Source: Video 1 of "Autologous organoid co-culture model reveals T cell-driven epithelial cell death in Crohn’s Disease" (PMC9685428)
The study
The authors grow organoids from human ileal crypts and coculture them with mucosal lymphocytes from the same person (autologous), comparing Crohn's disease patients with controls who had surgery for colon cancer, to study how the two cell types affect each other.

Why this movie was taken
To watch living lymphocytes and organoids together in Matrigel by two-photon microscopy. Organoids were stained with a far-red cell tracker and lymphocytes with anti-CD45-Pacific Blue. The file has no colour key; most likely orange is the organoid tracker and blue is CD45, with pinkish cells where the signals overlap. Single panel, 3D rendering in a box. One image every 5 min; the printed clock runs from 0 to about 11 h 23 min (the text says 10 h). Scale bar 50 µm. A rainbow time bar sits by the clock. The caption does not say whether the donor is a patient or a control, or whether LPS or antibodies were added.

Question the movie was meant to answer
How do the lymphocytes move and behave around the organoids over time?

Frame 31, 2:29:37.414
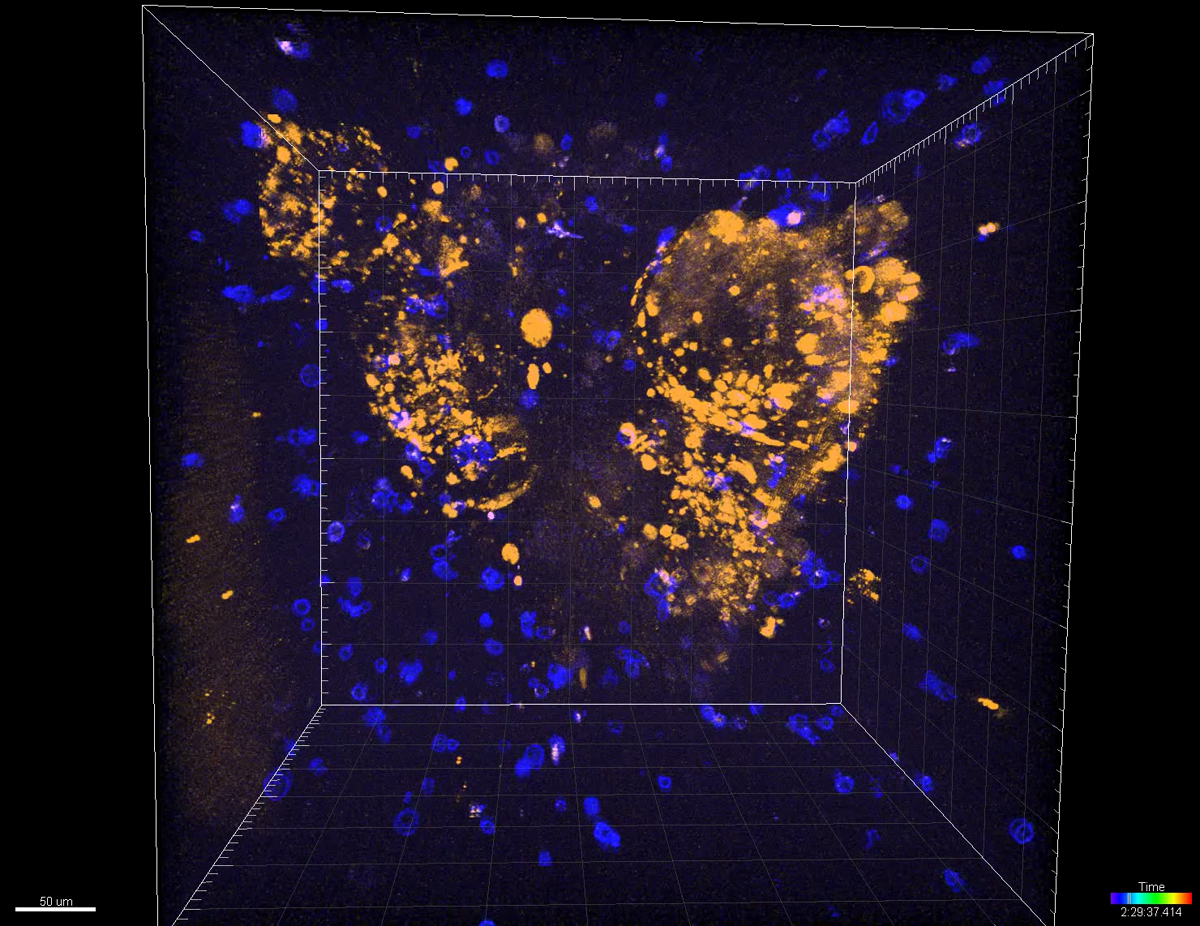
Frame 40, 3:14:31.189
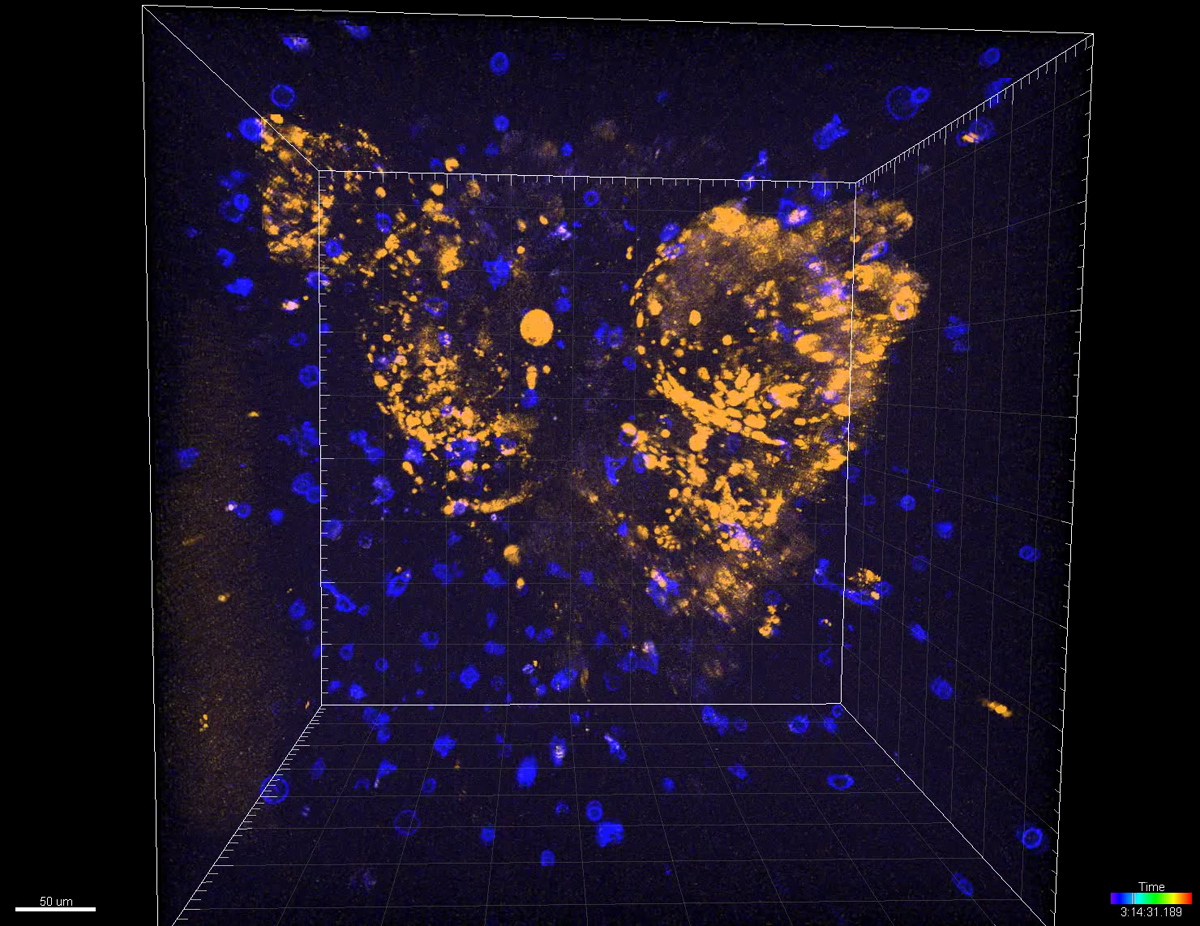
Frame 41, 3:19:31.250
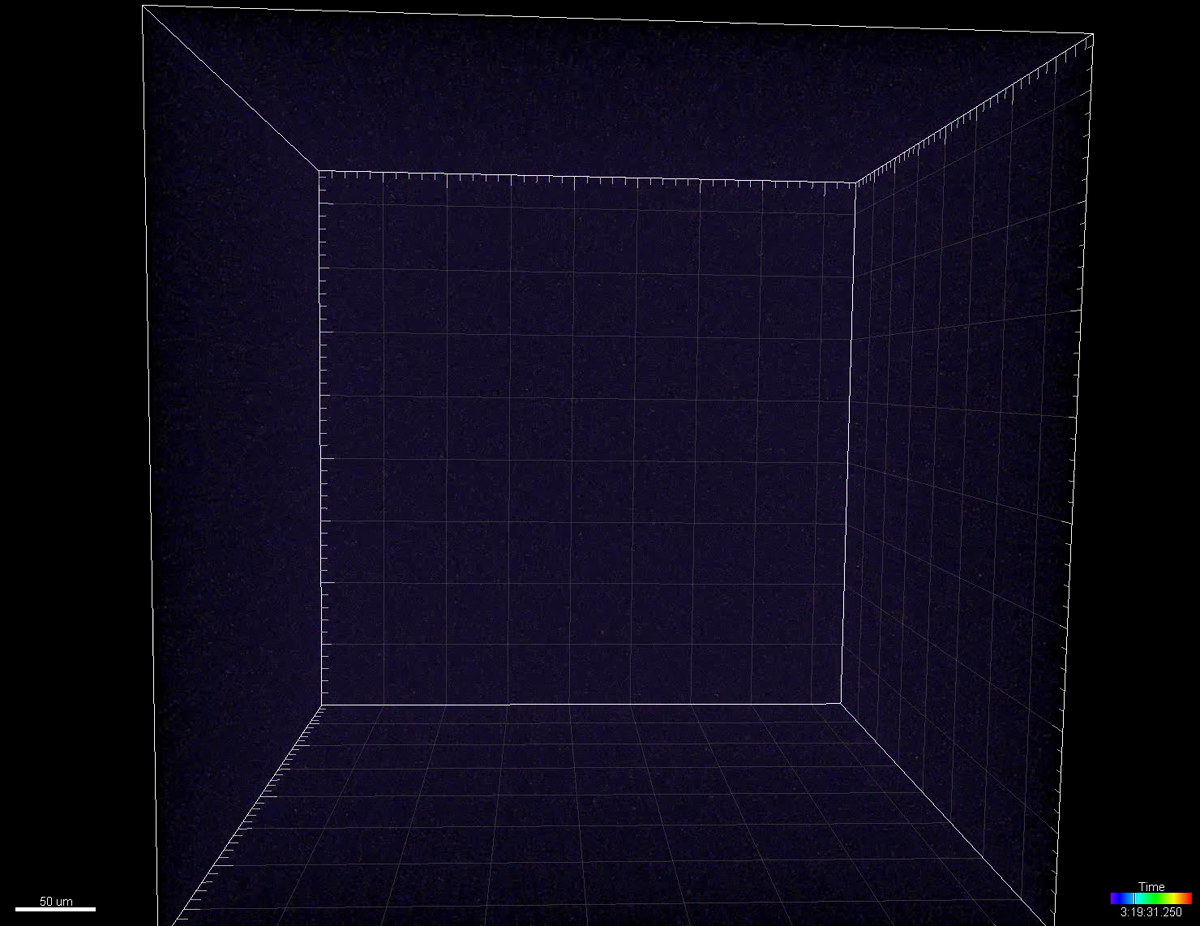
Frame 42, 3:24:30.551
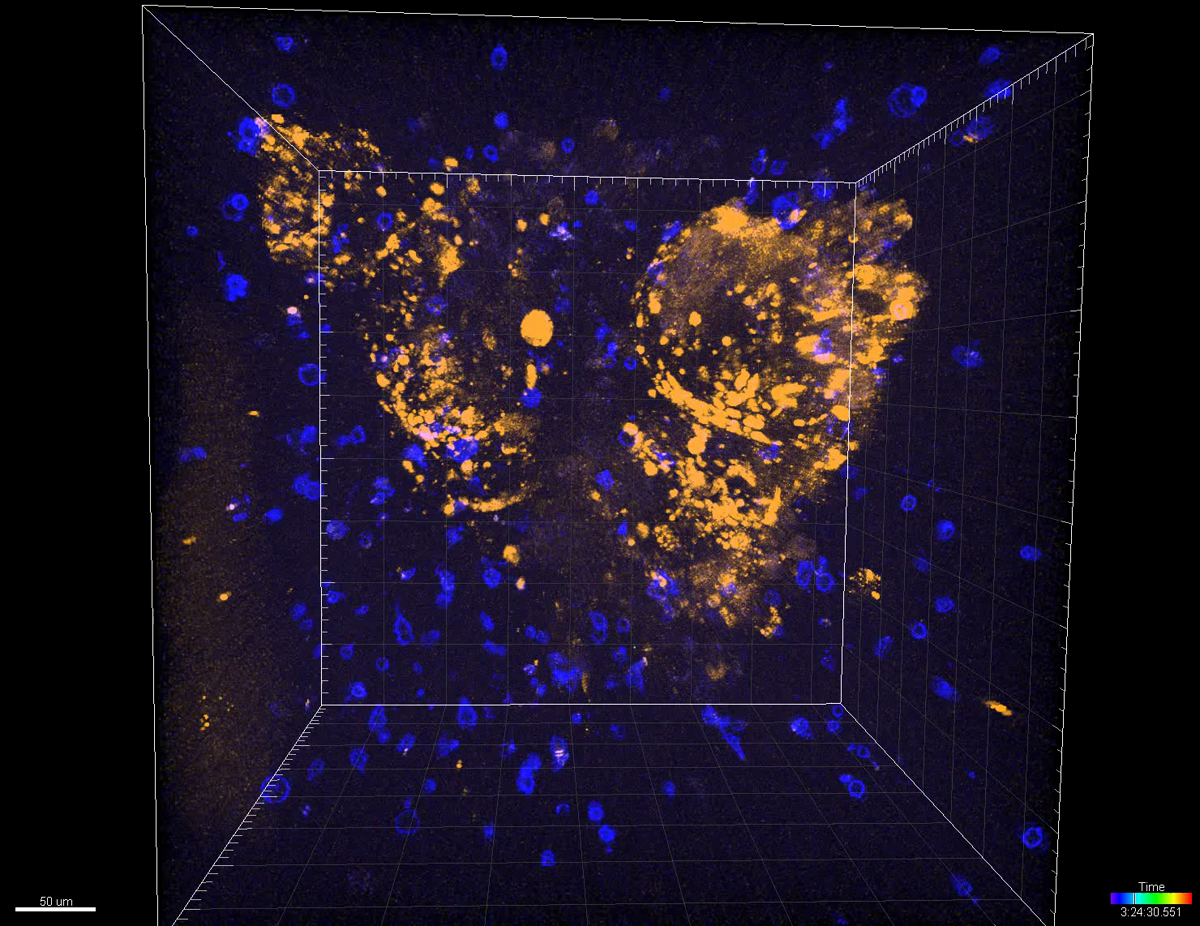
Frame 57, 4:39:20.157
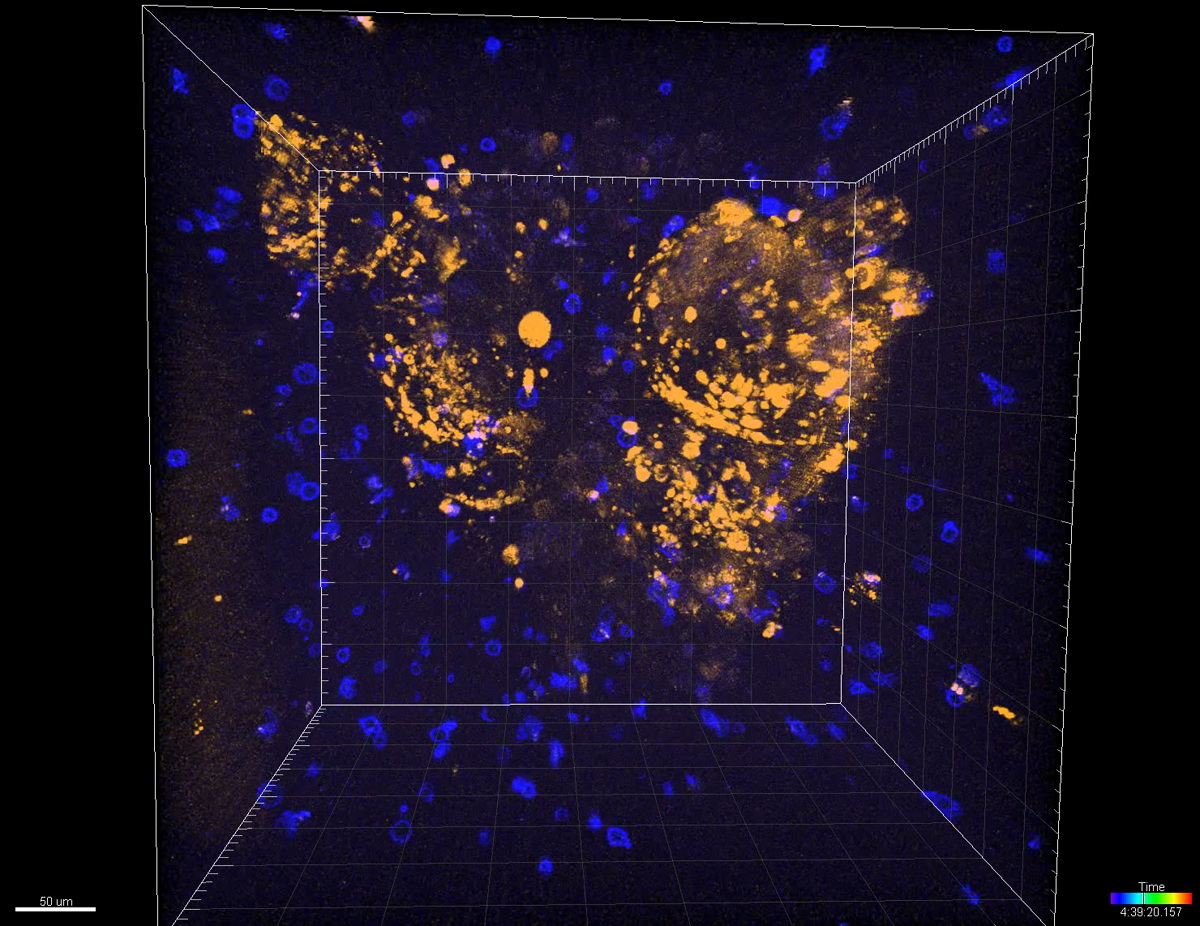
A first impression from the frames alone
Crawling leukocytes haul bright, compact tracker-positive cargo over tens of micrometres. Seen: from about 2 h 15 min, and several times later, CD45-positive cells move through the gel with a bright tracker-positive load, mostly behind them. One covers roughly 65 µm in 30 min in projection. This differs from the early leukocyte label, which was weak, cell-wide and mostly gone by 1 h 35 min. The later cargo is rare, compact and bright. Known: migrating T cells gather adhering material at the uropod, phagocytes engulf apoptotic cells, and leukocytes can nibble membrane from partners. Inference: the cells acquired epithelial material after embedding and carry it away from the organoids, which could spread epithelial antigen or debris. The background does not predict this, and CD45 cannot say whether the carriers are lymphocytes or myeloid cells.

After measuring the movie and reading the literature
Crawling immune cells tow labelled clumps, source unknown
In one movie of human gut organoids with the donor's own immune cells, 14 tracked crawling immune cells towed a bright dye-positive clump behind them, and clumps were seen left behind three times, but no pick-up was seen and the clump may come from gut cells or from immune cells.

The step that would prove acquisition, a leukocyte taking material from an organoid, was never seen. The best candidate failed: the orange body dimmed before contact and recovered afterwards. No leukocyte-only culture or raw stack exists to test the source.

What is seen is nonetheless clear. Fourteen hand-linked CD45-positive cells crawled through the gel with a compact, bright, tracker-positive load, over net projected distances of 14-104 um at 1.4-5.7 um/min. The load lay behind the cell in 52 of 53 steps, and on average in all 14 carriers. In 26 images of 12 carriers its centre was about 11 um from the cell's, against 2.4 um for 80 dual-labelled objects at the start. In three cases, one from a tracked carrier and two from other cells, the cell walked off and the load stayed. This makes a delay between channels or overlap in depth very unlikely for these cells. I infer a clump on, or shed from, the uropod.

Where the material comes from is open. The three fresh drops are nearer in colour to organoid objects than to the early labelled leukocytes. But drops A and B faded almost to nothing within 85-100 min, while a static orange bead of similar brightness hardly changed over seven hours. The early leukocyte label also fades fast, to 24% by frame 19 with CD45 steady. That favours dye from leukocytes, either the carrier's own or from dead cells. I put leukocyte-derived material at about 45% and epithelial debris at 40%. CD45 cannot say whether carriers are lymphocytes or myeloid cells.

Export away from the organoids is not supported. Nine of 14 came closer in projection, two moved away and three were level. Cells entering at the margin can mostly only move inwards, so this is no evidence of attraction either. A trailing load is present at frames 2-4, so onset is not late. I withdraw my first statement that loads are common: 82 of 600 mobile CD45 objects had nearby orange, but so did 52 of 600 random boxes.

The paper uses the movie for contact and infiltration and tracked only cells touching the organoid. Fig 2B is a still of this scene; Figs 3 and 4 and Supplementary Figs 1-5 show no carriage. The nearest paper opened has bacteria riding neutrophil uropods. What remains new is towed and dropped tracker-positive clumps in one human gut coculture: a new case of a known kind.

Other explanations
1. The carrier's own dye at its rear, unbleached because the cell came from outside the imaged volume. FOR: in 46 near-static early dual-labelled cells orange fell to 48% by frame 7 and 24% by frame 19 while CD45 stayed at 96%; dropped loads fade as well, unlike a static bead; several carriers first appear bright at the box margin, three in frame 81. AGAINST: early label mostly within the outline (77% v 2%); 3 of 3 drops show little CD45; drop A held its brightness for about 45 min before fading. About 25%.
2. Debris of dead leukocytes. FOR: many leukocytes carried orange at frame 1, and drops fade. AGAINST: little CD45 signal in fresh drops. About 20%.
3. Delay between channels. AGAINST: 3 drops stay after the cell leaves; offset persists in a near-stationary loaded cell. Under 3%.
4. Chance overlap in depth. It does matter for automatic counts (8.7% in random boxes) but cannot give 52 of 53 rear positions along tracks of up to 10 frames. Under 3% for the tracked set.
5. Phagocytosis. One cell (410,85) stopped, rounded and held its load over or at its ring to frame 117; 1 case, depth unknown.

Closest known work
Nearest opened: PMC3174955 (passages). Neisseria microcolonies ride the uropod of crawling human neutrophils, including removal from epithelial cells; it also cites protein-coated beads moving to the uropod. Same: a load at the rear of a migrating leukocyte, transported. Different: bacteria and neutrophils. Left as new here: tracker-positive clumps towed and left behind by CD45+ cells in a human gut organoid coculture in gel, source unknown.
PMC8152227 (opened, passages): IEL-organoid live imaging; nothing on carried material in those passages.
PMC8771540 (opened for debris/fragment/drag): T cells with tumour organoids; nothing on carried debris found.
PMC2965768 and PMC3619129 (abstracts only): HIV Gag at T-cell uropods; PSGL-1 and other adhesion receptors enriched there.

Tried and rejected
Pick-up from the orange body at (511,557): rejected, it dimmed from about frame 95 and recovered by 114. Loads being common: withdrawn, 13.7% v 8.7% in random boxes. Channel delay: rejected by drops. Global jump at clustered arrivals: not seen. 'Weak' early label: rejected. Unexplained: blue in dropped loads rises late (88 to 177 at A; also at B and C), perhaps antibody binding to debris or a display effect as orange fades. Literature searches for T cells towing apoptotic debris gave no direct match, weak evidence because only titles and abstracts are searched.

